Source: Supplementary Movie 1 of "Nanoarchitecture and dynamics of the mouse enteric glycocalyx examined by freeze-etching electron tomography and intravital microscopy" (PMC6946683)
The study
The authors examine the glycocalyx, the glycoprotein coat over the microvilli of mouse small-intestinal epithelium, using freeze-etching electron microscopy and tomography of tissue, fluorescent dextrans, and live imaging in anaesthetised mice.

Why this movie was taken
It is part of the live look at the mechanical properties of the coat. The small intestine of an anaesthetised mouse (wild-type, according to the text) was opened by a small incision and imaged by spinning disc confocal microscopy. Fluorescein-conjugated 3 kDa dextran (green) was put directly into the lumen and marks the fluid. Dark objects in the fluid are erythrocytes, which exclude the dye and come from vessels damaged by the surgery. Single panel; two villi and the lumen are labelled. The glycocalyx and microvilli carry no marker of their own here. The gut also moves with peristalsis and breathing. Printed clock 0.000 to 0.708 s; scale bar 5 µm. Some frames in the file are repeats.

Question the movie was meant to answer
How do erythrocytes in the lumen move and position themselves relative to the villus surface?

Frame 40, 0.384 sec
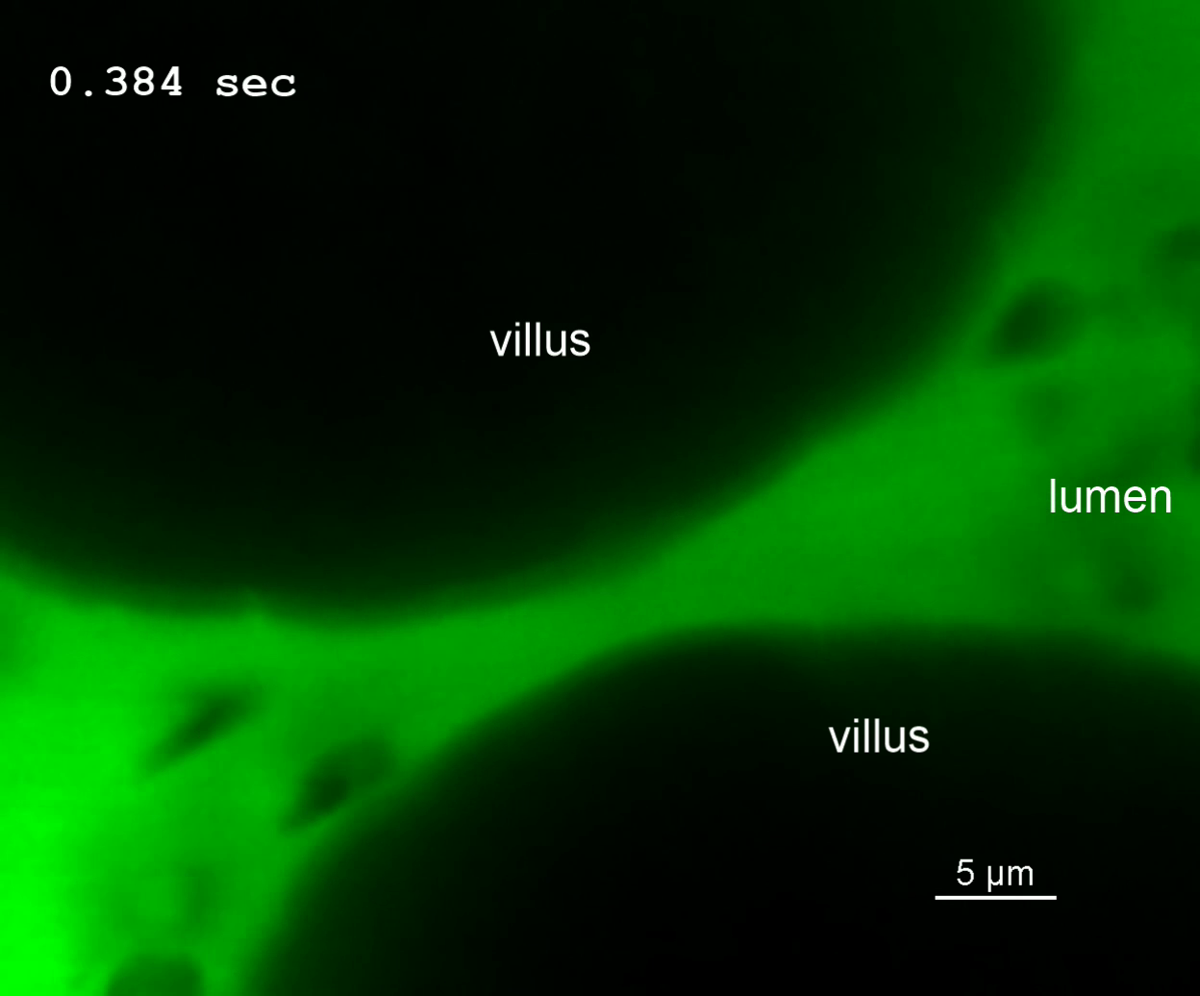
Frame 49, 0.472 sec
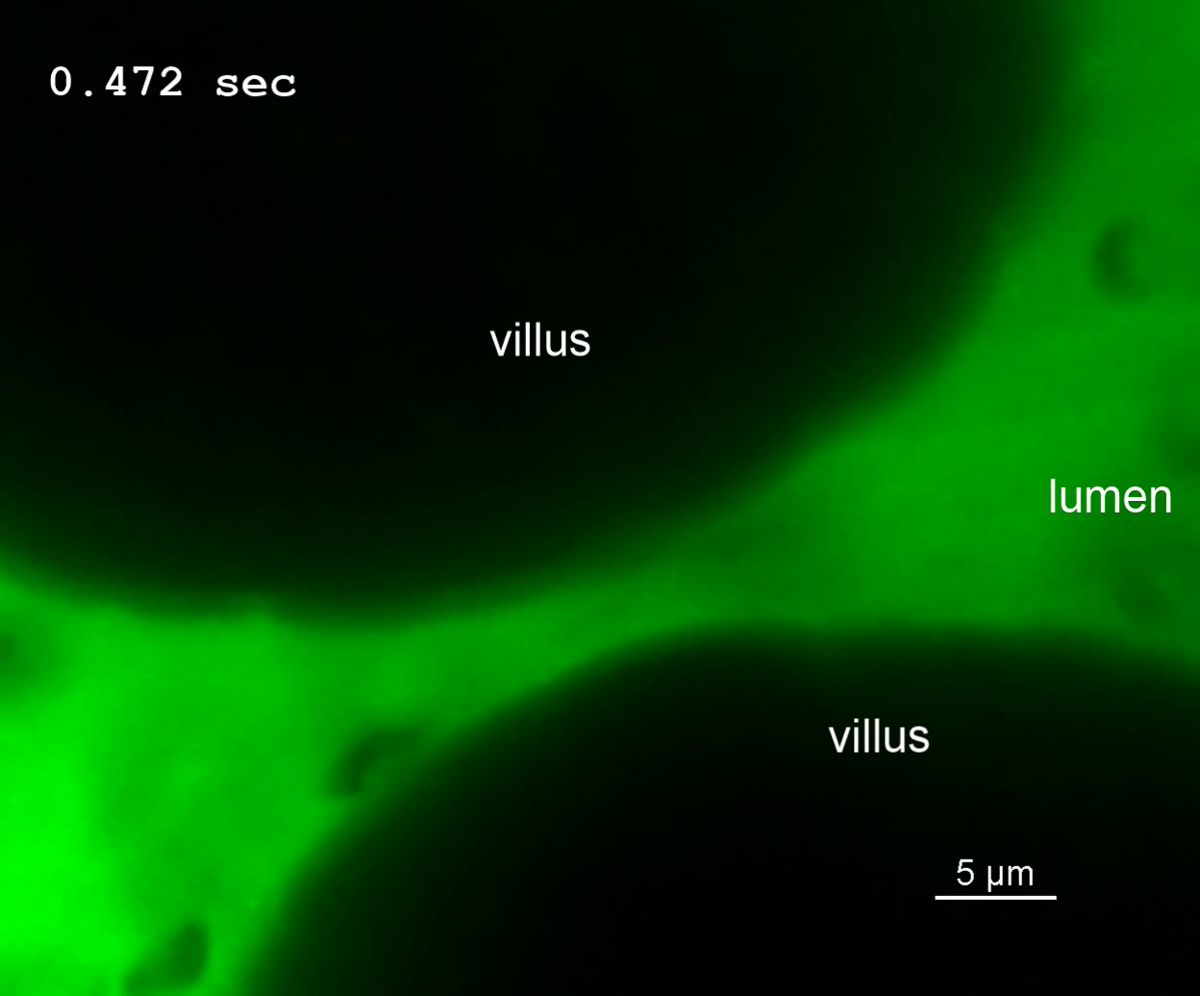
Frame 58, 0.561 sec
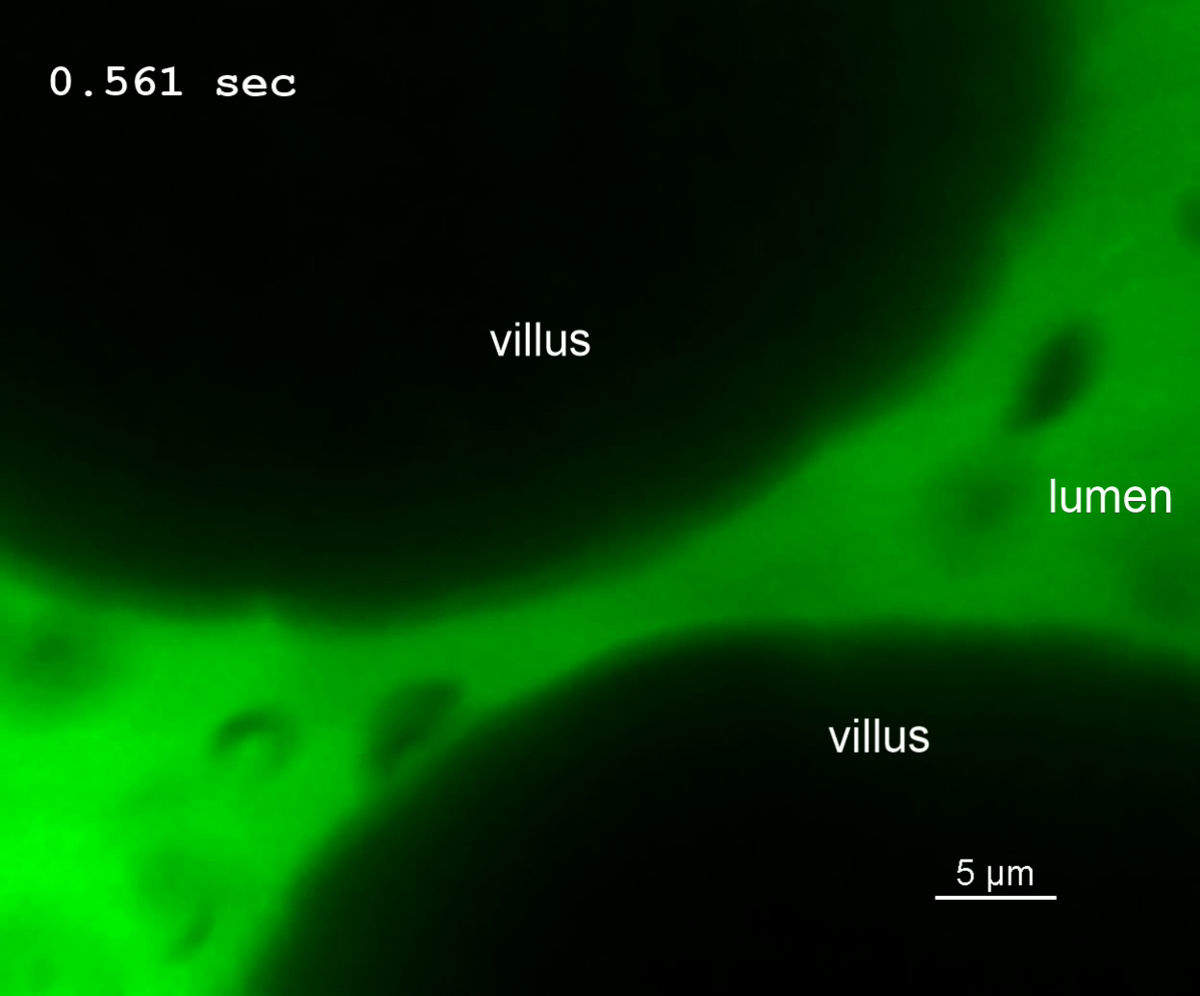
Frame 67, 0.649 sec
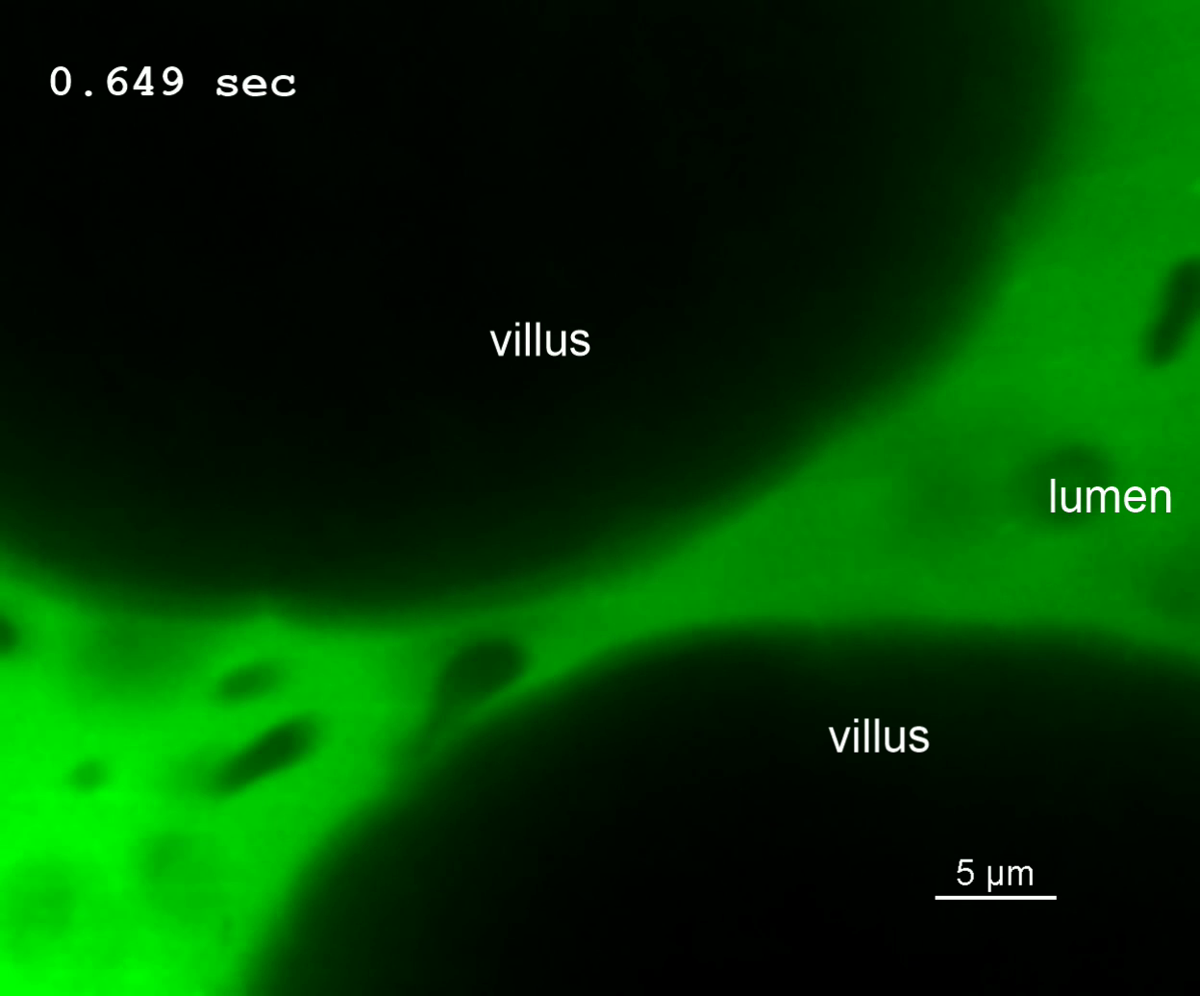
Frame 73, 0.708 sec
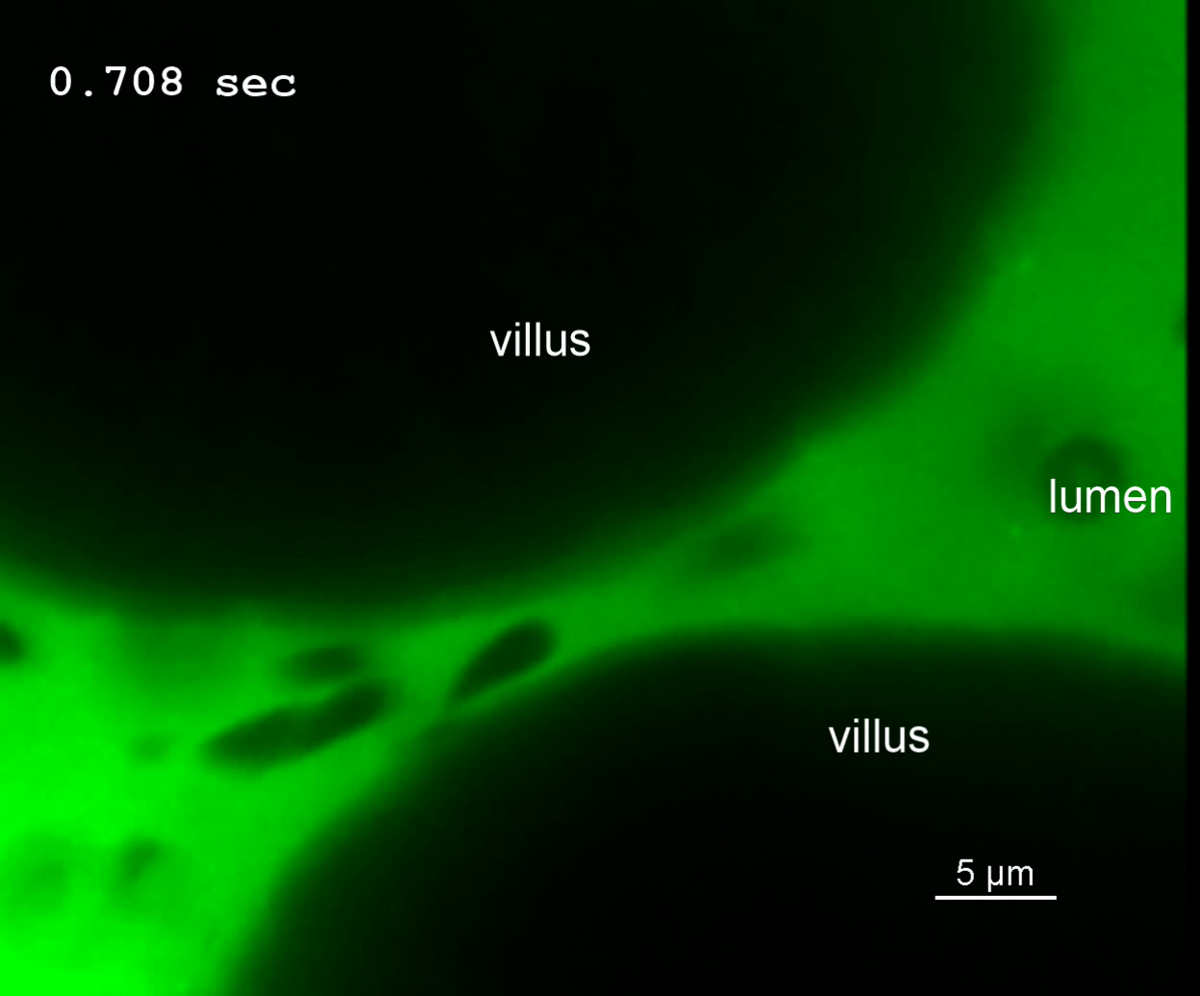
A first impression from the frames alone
A wall-side cell seems to pause for about 0.1-0.15 s, then starts to creep. Seen: the blurred body first shows at the field edge around 0.354-0.413 s and shifts by only a few tenths of a µm until 0.502 s. It then moves about 0.5-1 µm per 30 ms step. Over the same period (0.384-0.443 s) a mid-channel cell moves 3-4 µm per step. The notes describe only the later creep. Inference: a start from near rest, without a visible change in the villus, is what brief capture and release at the coat would look like. It could also be a local stagnant pocket, a gain in height above the wall, or a centroid biased because the field edge cuts the cell. This is the best candidate here for transient interaction with the villus surface.

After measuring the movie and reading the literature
Apparent cell pause is mostly an edge-cropping effect
A blurred red blood cell near a villus seemed to stop and then restart, but its front edge kept moving as it entered the picture, so most of the stop is probably an effect of the picture edge cutting the cell, with at most one very slow 30-millisecond step.

The question was whether an erythrocyte beside the upper villus stops for 0.1-0.15 s and then lets go, as brief capture by the glycocalyx would look. This rests on one cell and one event. First, what cannot be settled: until about 0.50 s the cell's middle is at or beyond the field edge, there is no depth information, and the coat is unlabelled. A resting cell whose darkness and width along x both change freely fits as well as a moving one, so rest is disfavoured, not excluded.

The cell is real. It darkens the left edge from about 0.325 s and forms one continuous track. I followed its leading margin relative to a villus notch, since the stabilised villus still shifts by several pixels. The margin advanced 0.55, 0.57, 0.30, 0.36 and 0.62 µm per 30 ms step from 0.354 to 0.502 s, 2.4 µm in all (range 2.0-3.0), then about 0.9-1.25. That is not the few tenths of a µm first reported. The centroid of the visible part, however, crept by only 0.06-0.37 µm, and a simulated cell entering at constant speed gives a similarly lagging centroid.

Could a resting cell merely darken as it comes into focus? Its normalised profile broadens from 0.354 to 0.443 s, and at equal parameter number movement fits better than rest plus darkening (rms 0.0188 against 0.0241). The flexible rest model succeeds only with x-width tripling while y-width stays constant. Entry past the edge explains that more simply; this is inference.

A real slowing remains, with one of five steps nearly still (0.03-0.3 µm by most measures, 0.443-0.472 s). Comparators are mixed. Three of three tracked cells dip at that step in uncorrected coordinates, but after villus correction none has its lowest speed there; only the ring cell shows a sustained fall, from 2.0 to 1.3-1.4 µm per step, and the lower wall cell does not correlate. Flow change, height, rotation and a momentary hitch therefore stay untested causes. The contrast with the one tracked mid-channel cell, about 3 µm per step, is correct; the lower wall cell is also slow.

The paper says erythrocytes glide without touching microvilli in fluid moved by contractions, breathing and heartbeat. It reports no pause or speed in the parts read; Fig. 4d is a still and marks another cell. Near-stagnant fluid between immobile villi and erythrocyte adhesion to endothelial coat are the nearest outside results opened.

Verdict: early slowness real, long pause probably mostly edge cropping, capture unsupported.

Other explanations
1) Brief capture and release at the coat. For: one near-still step; wall-facing bands lag then. Against: advance on both sides; dark core about 2.5 µm from the soft visible boundary at 0.50-0.53 s, against a coat of about 1 µm, though blur makes the gap unreliable. The apparent gap is smallest (1.1, 0.4 µm at 0.59-0.62 s) when it moves faster. 0.04.
2) In-plane rest without capture, while the cell turns or rises into focus. For: equal fit with ten more parameters. Against: requires growth in x alone. 0.1.
3) Flow modulation by gut or breathing. For: ring cell 2.02 to 1.43, 1.37, 1.30 µm per step after villus correction, 1 of 3 comparators with a clear sustained fall. Against: lower wall cell does not match step by step; mid cell quickens until 0.413 s. As a contributor 0.4.
4) Local stagnant corner or height in the shear layer. Body is blurred and speeds up towards the neck; no z data. As a contributor 0.5.
5) Several cells taken for one. One continuous track (correlation 0.95-0.99 from 0.56 s). 0.05.
6) Stabilisation jitter. Notch and lower villus shift 4-8 px in the slowest step; it explains the common minimum of the comparators in uncorrected coordinates, not the candidate's slow step after correction.

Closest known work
Nearest: PMC6946683 (source, opened): same cells and gliding; no pause or speed. Left as new: only an unproven slow step in one cell.
PMC4067314 (opened passages): bead tracking around possum villi, virtually stagnant fluid more than 150 µm below villus tips when villi are immobile. Same: slow fluid between villi; differs: ex vivo, beads, no erythrocytes.
PMC4485165 (opened passages): AFM adhesion of erythrocytes to endothelial glycocalyx, raised when negative charge is removed; endothelium, imposed contact, no flow.
PMC5364477 (not opened; abstract beginning): red-cell flow over an endothelial surface layer on a chip.
Searches 18-21, 25 and 26 showed no report of erythrocytes pausing on enterocyte glycocalyx.

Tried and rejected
Free-amplitude single-frame fits were unstable before 0.383 s. A rest model with isotropic width change did not converge properly (rms worse than its simpler parent); it was replaced by the bounded fit with free x and y widths, which came out against a clean exclusion of rest. Absolute gap to the wall could not be turned into contact or no contact. Mid-cell tracking after 0.413 s and ring tracking after 0.502 s jumped to other structures and was dropped. The lower wall cell changes shape, so single steps are noisy. A second edge-cut body at 0.62-0.71 s also looks slow (0.51, 0.21, 0.29 µm) but was not corrected for the edge. My first draft's statement that slowing was shared by the other cells is narrowed: after villus correction only the ring cell shows a clear sustained fall.

